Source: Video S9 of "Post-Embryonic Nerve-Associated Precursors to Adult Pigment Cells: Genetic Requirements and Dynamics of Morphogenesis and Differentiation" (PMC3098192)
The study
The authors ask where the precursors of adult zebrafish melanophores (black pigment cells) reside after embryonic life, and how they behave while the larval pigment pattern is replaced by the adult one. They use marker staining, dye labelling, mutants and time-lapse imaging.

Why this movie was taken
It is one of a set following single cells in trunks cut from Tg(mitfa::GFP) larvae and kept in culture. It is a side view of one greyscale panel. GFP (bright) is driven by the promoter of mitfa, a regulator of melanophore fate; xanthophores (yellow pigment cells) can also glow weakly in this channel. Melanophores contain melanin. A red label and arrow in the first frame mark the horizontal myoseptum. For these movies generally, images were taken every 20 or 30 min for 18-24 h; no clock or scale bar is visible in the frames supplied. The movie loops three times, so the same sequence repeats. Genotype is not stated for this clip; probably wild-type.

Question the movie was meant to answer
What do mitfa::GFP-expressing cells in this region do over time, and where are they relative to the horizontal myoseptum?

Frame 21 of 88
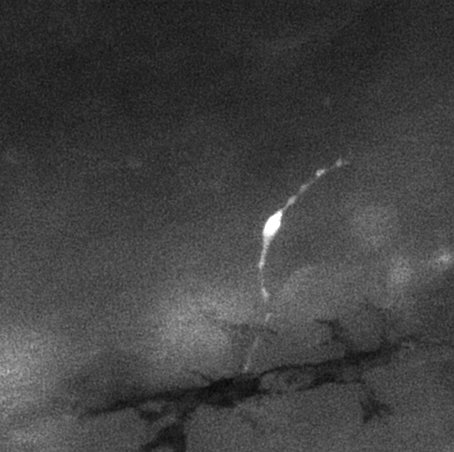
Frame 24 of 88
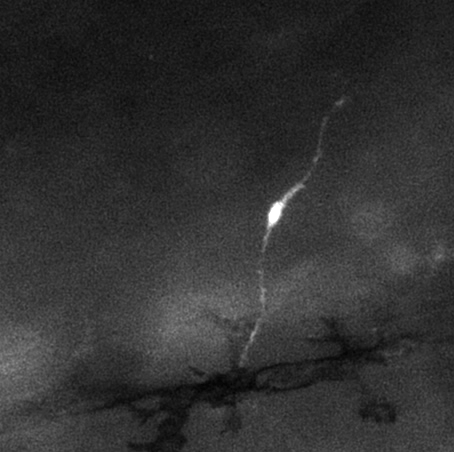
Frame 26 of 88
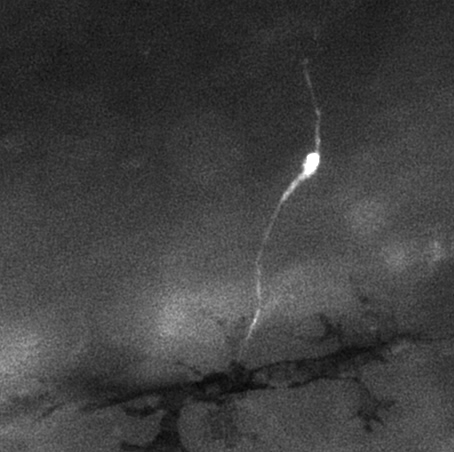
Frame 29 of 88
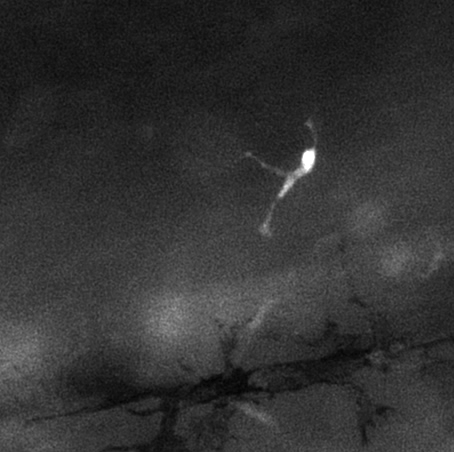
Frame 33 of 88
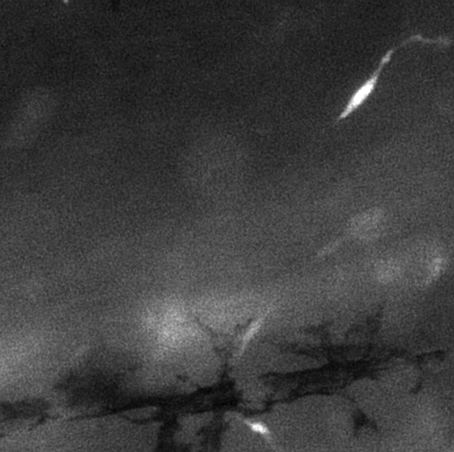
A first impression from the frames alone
The tail appears to catch at places where the cell body paused or turned earlier. Seen: after release (frame 27) the tail end first stops as a knob near the bend the body rounded at frames 19-20. At frames 28-29 it sits close to where the body paused at frames 21-23. At frame 31 it sits close to where the body rested at frames 25-30. At frames 33-34 the fixed rear tip lies close to where the body sat at frames 31-32. The notes describe these holds one by one but not this recurrence. Inference: a paused body may build stronger adhesions or matrix contacts that later hold the rear, so each stall sets the next anchor. Against this, the tail must lie on the body's route and pauses cover much of that route, so chance or fixed sticky spots in the tissue could give the same match. This is one cell, and the replay is not a repeat.

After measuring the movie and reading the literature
Do tail stops mark earlier cell pauses?
In one pigment-cell precursor crawling across a young zebrafish's flank, the tail held twice near places where the body had been slow or at rest, but sharing one narrow path could give the same match, and a second cell's tail slid straight through its longest resting place.

No adhesion marker was imaged and only one cell takes each route, so whether pausing makes an anchor could not be tested directly. The test that could be run, closeness of tail stops to body pauses, did not beat chance.

A pigment-cell precursor leaves the horizontal myoseptum and crosses the flank as a bright body between two long thin processes. The first reader saw its tail stop where the body had paused. The movie holds 27 distinct images of one cell; the other passes are copies. After drift correction, I placed body, front and tail along the route. Of four proposed tail stops, two are holds: 121-122 px (frames 28-29) and 273-274 px (frames 33-34). The knob at frame 27 and the tip at frame 31 are single images beside steps of 37 to 69 px.

Both holds are 1-5 px from an earlier body position, which favours the reader. But body and tail share one narrow track, and 69% of the tail's stretch is within 15 px of some body position. Against random points on that stretch the four stops give P = 0.14, the two holds P = 0.14, and all eight tail points P = 0.07. Shuffling the pauses instead gives P = 0.010 to 0.065, though it places pauses where the tail never went. With so few events an association cannot be excluded.

In Video S10 a second cell's tail held for about 18 images where the body began. Its body then rested for 14 images at one place, and the tail later slid through there without a hold. Counting both cells, 3 of 7 body rests were followed by a tail hold; the longest rest in each movie was not.

The front sometimes arrives first. In S9 it holds at 204-210 px before the body rests there, and in S10 a front swelling precedes the next body rest. This was noticed afterwards. In S9 it matches a rest at only 1 of 3 front sites, and neither of the two matched sites later held the tail for two images.

The source paper's Figure 7 shows a process preceding the body; Figures 8 and 9 count cell sources and fates. The passages read do not discuss tail stops. Front-first stepping is established in migrating neurons (PMC3062553; PMC7490296).

What is seen: two tail holds near earlier body positions in one cell. What is inferred: that sharing a path is enough to explain them. The anchor idea is not supported, and I make no claim beyond these two cells.

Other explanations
1. Front-chosen stations, used next by the body and later by the tail: about 20% as a cause of tail holds. For: in S9 the front tip or knob sits at 204-210 px (f18-23) before the body rests at 201-211 (f25-30); in S10 a front swelling near (y 91, x 412), f15-22, precedes the body rest at (87,413), f30-33. Against: of 3 S9 front sites only 1 matches a body rest; another (95-97) was merely crossed (90-104), and the third (249-253) misses the next rest (272-275) by about 20 px. In S10 the tail did not hold at the front-chosen rest (f34-35 pass through). Noticed after seeing the data.
2. A body pause builds a lasting anchor (first reader): about 8%. For: the two S9 holds and the first S10 hold. Against: 4 of 7 rests, including the longest in each movie, had no tail hold of two or more images.
3. Fixed sticky or structural sites in the tissue: about 5%. Not separable from 1, as no second cell takes the same path.
4. Drift or replay artefact: about 2%. Drift was corrected and copies removed; the closeness remains.

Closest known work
Nearest, opened at keyword passages: PMC3062553. Migrating neurons extend a leading process, pause, strengthen front adhesions, form a swelling, and move the nucleus into it, setting a new cell rear. Same: front-first stepping. Differs: neurons, few normal cells keep a tail, no map of tail stops against body pauses. Left as new: only the place-by-place comparison of tail and body in a pigment-cell precursor, which does not beat chance.
PMC7490296 (opened at keyword passages): review of the two-step movement, with less adhesion at the cell body during its move; not in favour of strong body-made anchors.
PMC8257581 (not opened, abstract): cells guided by long-lived memory of their path; about trajectories, not tail catching.
PMC5532600 (not opened, abstract): swelling in the leading process of neurons.
PMC3098192 (source, opened): as above.

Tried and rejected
Replay as repeats (exact copies). Drift from melanophores (they remodel). Automatic tail detection (it cut the thin tail in f19-29), replaced by hand reading, which was not blind. f27 and f31 as holds (single images). The looser shuffle of pause sites (P = 0.010-0.065), as it covers stretches the tail never visits. S7 as a test (its cell does not leave). Not run: quantitative tracking in S5, S6, S13; any adhesion marker (none in the data).

